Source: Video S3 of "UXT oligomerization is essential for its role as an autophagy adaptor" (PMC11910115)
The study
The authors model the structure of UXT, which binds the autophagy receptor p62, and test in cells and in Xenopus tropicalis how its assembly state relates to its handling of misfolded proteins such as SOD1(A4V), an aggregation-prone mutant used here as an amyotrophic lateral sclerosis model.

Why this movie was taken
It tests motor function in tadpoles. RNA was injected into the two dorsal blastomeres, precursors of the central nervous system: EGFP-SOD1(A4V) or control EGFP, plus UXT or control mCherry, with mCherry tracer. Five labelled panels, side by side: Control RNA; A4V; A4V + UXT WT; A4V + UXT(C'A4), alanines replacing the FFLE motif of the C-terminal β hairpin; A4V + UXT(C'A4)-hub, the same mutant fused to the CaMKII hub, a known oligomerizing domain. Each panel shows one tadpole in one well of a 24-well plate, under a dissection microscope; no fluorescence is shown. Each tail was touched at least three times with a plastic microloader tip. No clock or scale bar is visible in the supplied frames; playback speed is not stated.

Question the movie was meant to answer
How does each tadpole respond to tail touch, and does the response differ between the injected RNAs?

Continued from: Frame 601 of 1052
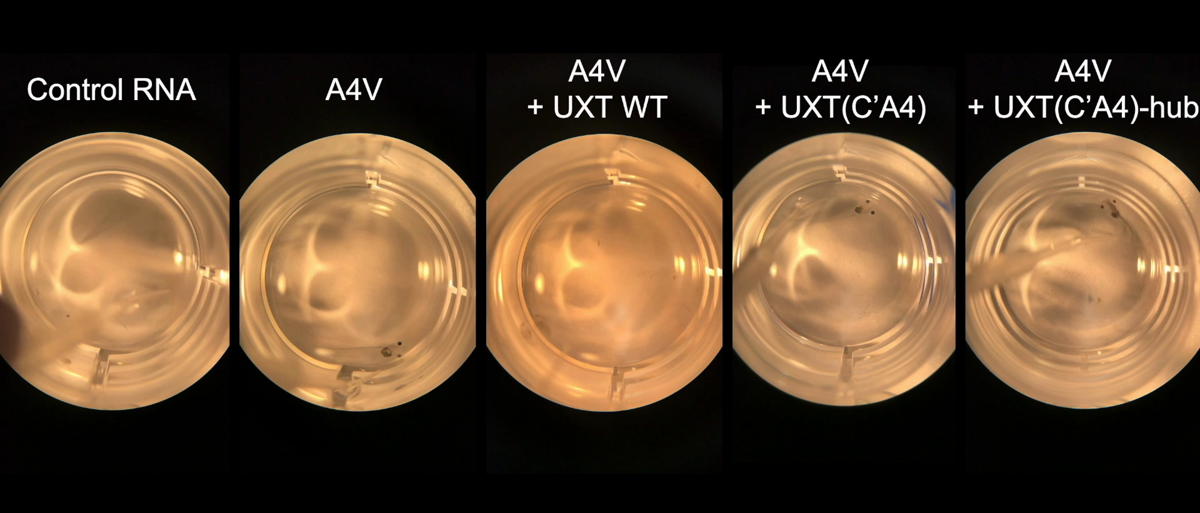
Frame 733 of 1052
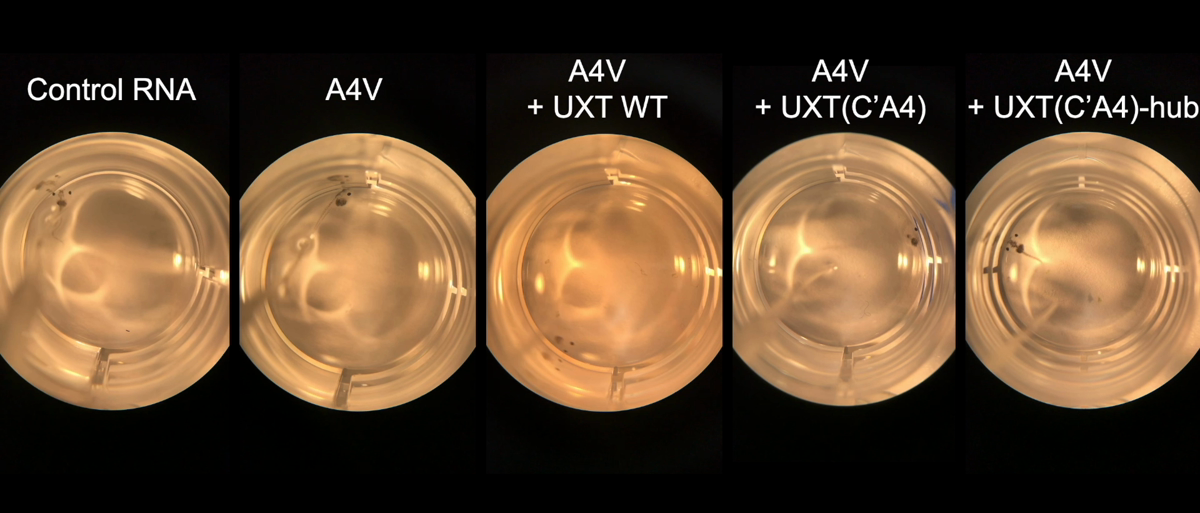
The A4V tadpole is lifted off the wall by the probe, but what follows is its best candidate for a movement of its own. The probe hooks its tail and carries it toward mid-well with the tail folded over the shaft. After it comes free it pauses, its hooked tail straightens, and it moves head-first to the opposite wall, slowing as it goes and covering less than a well radius. One weak tail stroke could do this, as could elastic recoil of the tail or water stirred by the retreating probe. It lies rolled on its side with a straight tail and shows no repeated bending, so no swimming rhythm is evident. In this group's earlier scoring, travel shorter than a well radius counted as a reduced response (PMC8007730).

The UXT WT tadpole contrasts with this: with the probe withdrawn it runs up the wall, turns back, crosses the well and then follows the wall for almost another half lap. Its rhythm and steering restart or persist without fresh touch.

The hub tadpole's tight bend becomes head-first travel along the wall before slowing, correcting my suggestion that it failed to establish swimming. The UXT(C'A4) animal is again swept along by the probe, tail leading, and then lies still. The control turns at the wall and creeps along it, tail curved, probably on declining spinal drive.

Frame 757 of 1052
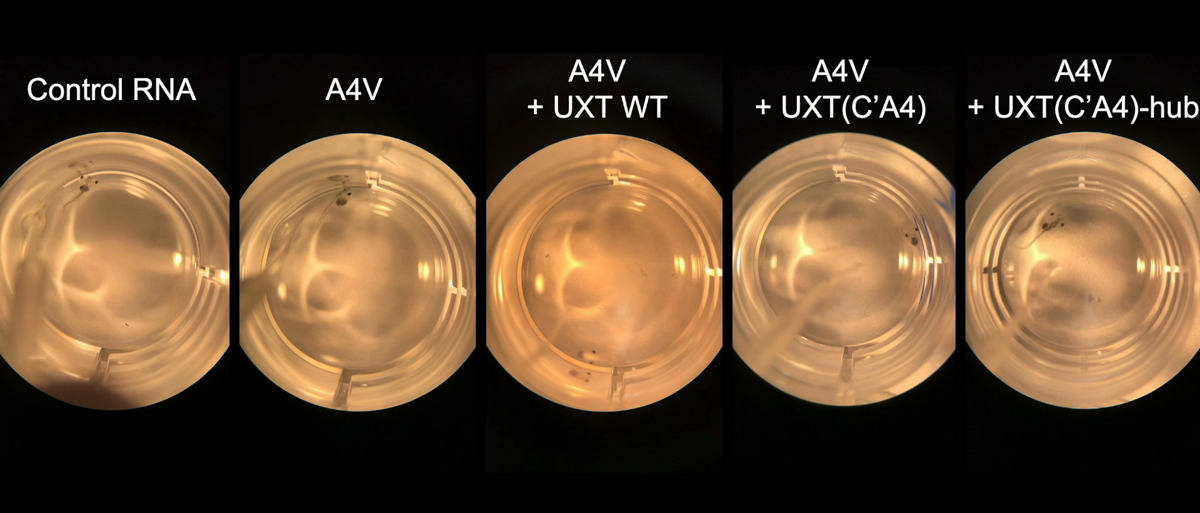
The control tadpole now swims only weakly, although the probe stays close behind it. It creeps head-first along the wall while its tail passes from one curve to another, so axial muscle is still being driven, but each contraction yields little thrust. Touch can therefore modulate output without triggering a full escape. Partial adaptation of skin input after repeated touches, or lingering inhibition after the last bout, could explain this, as could light or missed contact.

The hub tadpole makes a clear turn. It holds still at first, then swings its head off the wall through about a right angle within a few frames, before the probe reaches it, and moves off head-first with its tail bending from side to side. One-sided contraction followed by alternation would do this, so steering and propulsion both work in this animal, though the pace is graded rather than a dash.

The A4V tadpole stays at the wall as the probe approaches its tail region, but contact is unresolved and the wall lies ahead, so this is not a clear failure. The UXT WT animal edges along its wall with no probe visible. The UXT(C'A4) animal stays put with the probe still short of it, so it gains no new test.

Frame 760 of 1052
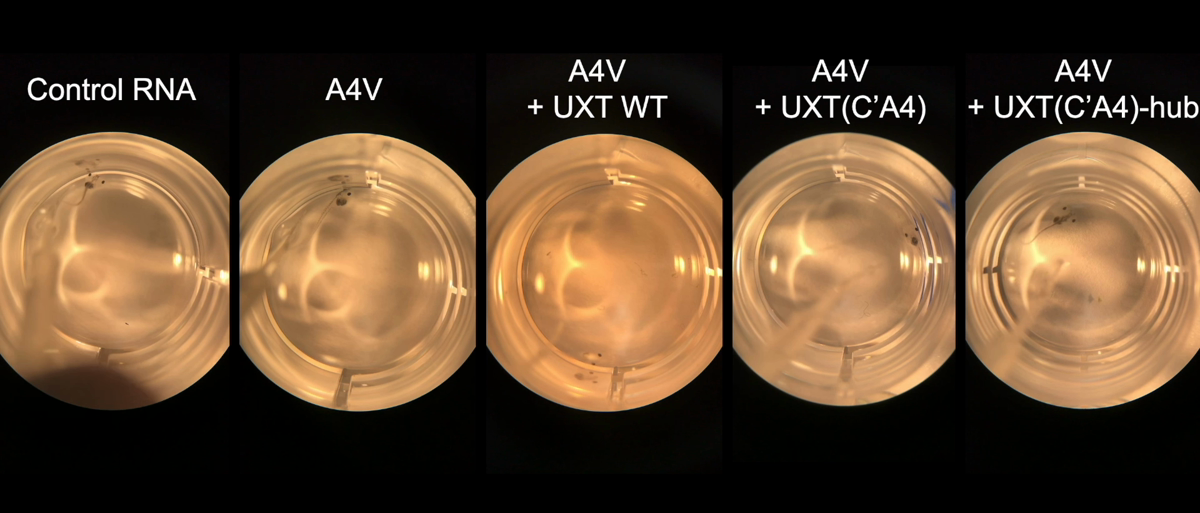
The control tadpole's axial muscle alternates between its two sides even while swimming is weak. Its tail first trails in a shallow wave, then sweeps into a curve toward mid-well, and by the next frame hooks back toward the wall, while the head advances only slightly. The spinal rhythm and reciprocal inhibition therefore appear intact, so the low thrust more likely reflects weak contractions or an uneven wave along the tail than a missing left-right switch. In Xenopus tadpoles, swimming beats commonly run at about 10-25 Hz, so a full beat could fall between frames and these bends cannot give a frequency.

The hub tadpole keeps moving head-first away from the probe, its tail straightening from a hook, which fits propulsion from a tail stroke in a slow bout already under way. The A4V and UXT(C'A4) animals hold still and the UXT WT animal barely shifts; without clear contact, none of these is a failed response.

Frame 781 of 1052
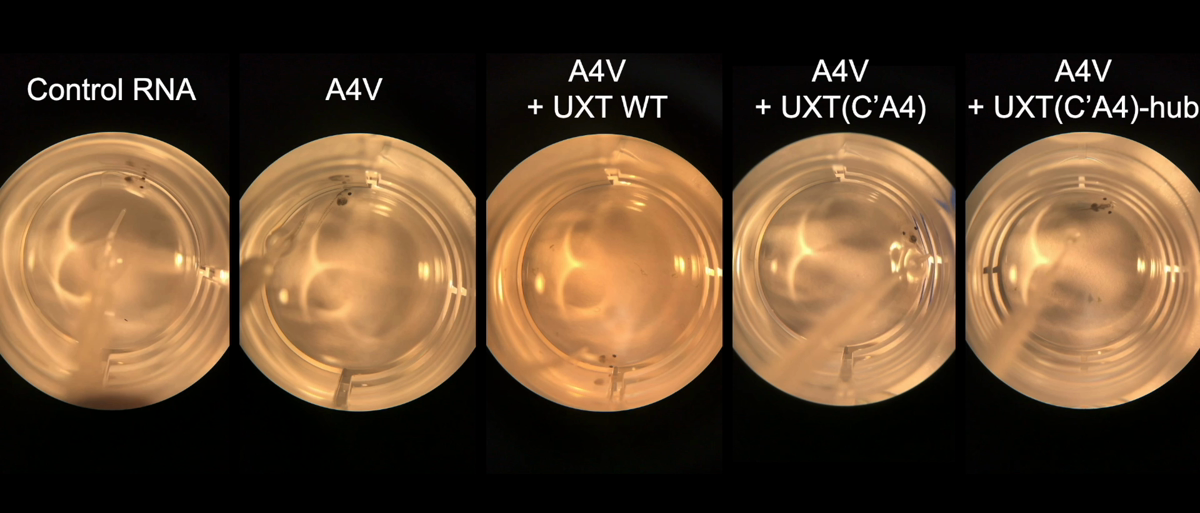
The control tadpole's weak swimming steps up when the probe catches its tail, so light or missed contact now explains the earlier creeping better than adaptation or lingering inhibition. Its tail keeps changing curve while the head barely advances; then the probe tip comes up to the tail and, within the last few frames, the animal moves farther along the wall than in all the preceding ones. Fresh skin input is probably raising excitatory drive to a rhythm already running, though this is still short of a full launch.

The hub tadpole keeps advancing steadily head-first ahead of the probe, extending its slow bout.

The UXT(C'A4) tadpole, by contrast, holds still although the probe arrives right beside it and lingers. This adds another candidate missed response to the earlier towing without swimming, although tail contact is hidden by distortion at the water surface. The A4V animal also stays at the wall with the probe alongside its tail region. The UXT WT animal edges slightly along its wall without clear contact.

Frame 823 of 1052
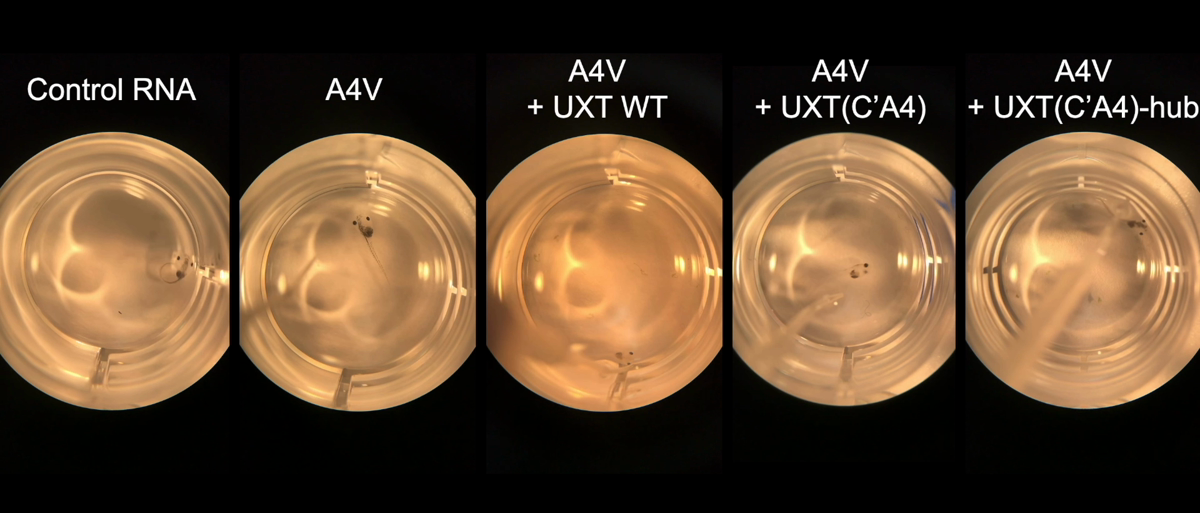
The control tadpole's weak swimming grows into a full escape once the probe has touched its tail. It runs head-first along the wall at about three times its earlier creeping pace while the probe withdraws, then slows with the probe gone. A powerful turn follows: within a few frames its tail coils almost into a loop and its head swings from pointing along the wall to nearly the reverse. Axial muscle can therefore contract hard after slow swimming. Strong one-sided motor drive would produce this coil; with no probe visible, the trigger could be head contact with the wall or spontaneous activity.

The UXT(C'A4) tadpole holds still beside the probe, then is drawn off the wall to mid-well as the probe pulls back. It follows the retreating probe almost exactly tail-first and slows smoothly, so dragging explains it better than a delayed escape. The A4V animal is also moved tail-first off the wall when the probe sweeps its tail, and then stops, straight-bodied and passive. The hub animal keeps advancing slowly head-first ahead of the probe. The UXT WT animal barely shifts.

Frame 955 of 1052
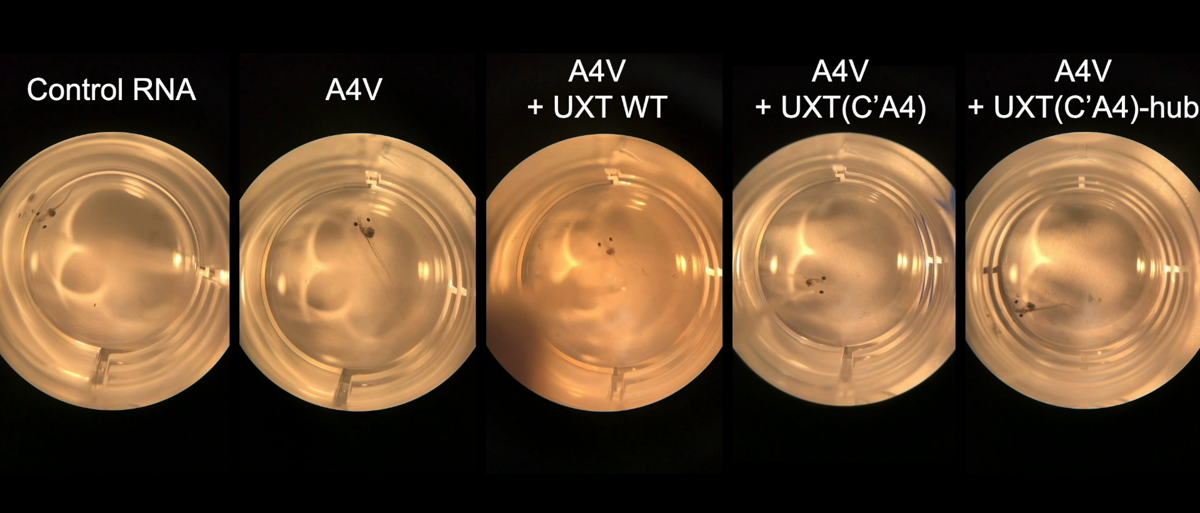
The hub tadpole now gives its longest escape bout, covering nearly half a lap head-first along its wall. The probe chases it for most of the way, its tip staying close behind the tail, and the animal comes almost to rest soon after the probe falls away. Its tail passes through a wavy bend during the fast phase, then trails straight as it slows. That fits alternating axial contraction renewed by repeated skin input, with drive declining once the input stops. The animal is clearly not limited to the weak advances seen earlier, but this bout does not show that its rhythm long outlasts touch.

The UXT WT tadpole leaves the wall and moves head-first beyond mid-well in uneven steps, with the probe following. Repeated touch is probably topping up a weak rhythm, though contact is hidden by surface distortion.

The control follows its wall at a steady pace with no probe visible, so its coiled turn led into sustained swimming.

The UXT(C'A4) tadpole coasts a little farther tail-first, then holds still, which again favours passive displacement over escape. The A4V animal stays at rest without a probe, so it is untested here, and near the end its picture is probably only a held frame.

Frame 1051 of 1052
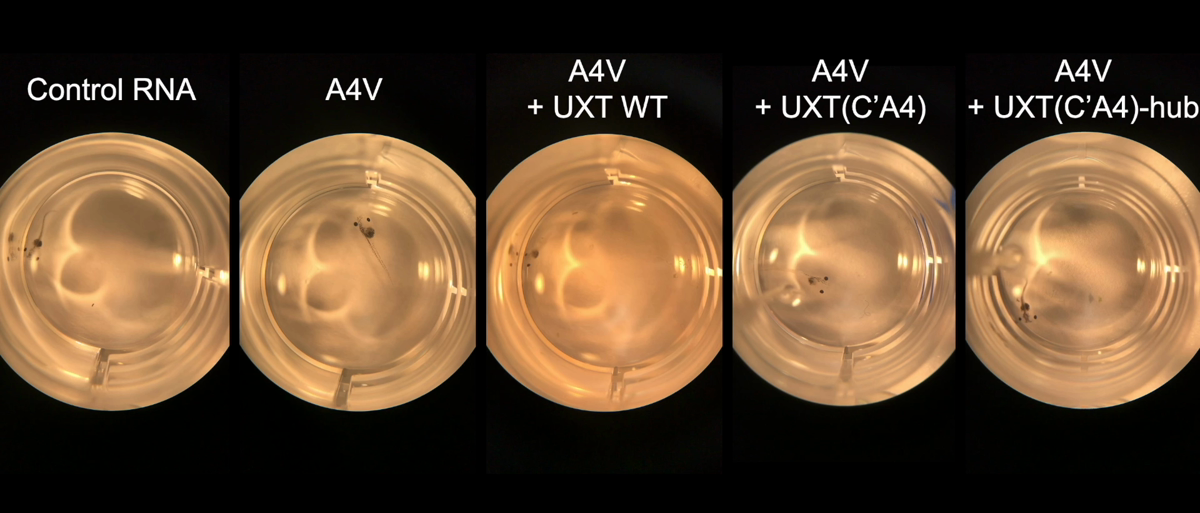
The UXT WT tadpole steps up from a weak advance to a faster escape once the probe tip comes up close behind its body. It creeps head-first at first, then crosses to the wall and follows it as the probe withdraws. This fits skin input pushing spinal and hindbrain circuits past the threshold for a stronger burst. Its final stillness is not a stop that can be read, because the closing images are skipped and then held; the same holds for the control, which was still following its wall before its picture froze, and for the A4V animal.

The UXT(C'A4) tadpole holds still as the probe passes over its head twice and then returns to its tail region. Contact depth is hidden by surface distortion, but this is its most persistent lack of response. The hub tadpole swings its head along the wall as the probe works close by and its tail bends, a weak turn or a push.

Over the movie, the control and UXT WT animals swim head-first in sustained bouts and the hub animal does so more variably. The A4V and UXT(C'A4) animals move almost only when the probe hooks or sweeps them, usually tail-first or sideways. That pattern would fit FFLE-dependent help from UXT that oligomerization can largely restore, but one animal each cannot establish it.

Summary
Touching a *Xenopus* tadpole's tail normally excites skin sensory neurons. Hindbrain and spinal circuits then drive motor neurons and axial muscle in left-right alternation, and the rhythm can outlast the touch. The control shows this: it launches with the probe at its tail (about frame 325), crosses its well and follows the wall after the probe withdraws (340-421). Later approaches evoke turns, another crossing (601), weak creeping (757-760) and a fast run (781-803). The UXT WT tadpole swims repeatedly without a visible probe (by 133, 265 and 733) and makes probe-associated escapes (550-574, and around 990-1007). The hub tadpole swims head-first by 133, turns and advances later (601-733, 740-781), and covers nearly half a lap with the probe chasing it (841-925). The A4V tadpole's large displacements (about 151, 297, 459, 629 and 787) all begin with the probe hooking or sweeping its tail; most continue tail-first or sideways and slow to a stop. One short head-first movement (about 640-667) may be its own. The UXT(C'A4) tadpole is likewise towed or swept (about 217, 443, 627 and 815) and otherwise holds still. SOD1(A4V) may be impairing neurons, but the movie shows only behaviour.

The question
The movie answers this for these five animals, though not for the groups. The control and UXT WT escape head-first in sustained bouts, and the hub animal does so more variably. The A4V animal shows almost no propulsion of its own, with one possible weak forward movement shorter than a well radius. The UXT(C'A4) animal shows no clear forward swimming, even with the probe beside or over it (135-209, 767-811, 955-1051). This fits FFLE-dependent help from UXT that imposed oligomerization largely restores. It also agrees with an earlier study from this group, in which SOD1(A4V) reduced or abolished swimming in 24 of 34 tadpoles and UXT protected them (PMC8007730). However, there is one tadpole per condition, contact is sometimes hidden, walls cut bouts short and even the control varies. The opening stills and final held frames carry no behaviour. Rescue needs scored groups; protein handling is not shown.

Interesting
1. Displacement is not response. The A4V and UXT(C'A4) tadpoles usually travel roughly 95-180 degrees away from their head direction, slowing smoothly, whereas the swimming animals travel within about 45 degrees of it. A score based on distance alone could mistake towing for escape. Confidence is high for the towing and low for a complete absence of contraction. High-speed video with the heading scored, plus motor nerve recordings, would test this.

2. The UXT WT tadpole swims repeatedly with no probe visible (by 133, 265 and 733), while the A4V and UXT(C'A4) animals never clearly start on their own. UXT might preserve or raise spontaneous activity, or this individual may simply be active. Confidence is low. Recording untouched siblings, including UXT WT without A4V, would separate these.

3. The control's responses range from creeping to dashes, and it coils sharply with no probe visible (by 823), then keeps swimming. Touch probably modulates an ongoing rhythm as well as starting one, and wall contact may trigger turns. Confidence is moderate for graded output and low for the wall trigger. Touching resting and swimming tadpoles with equal force, in small and wide arenas, would test both.

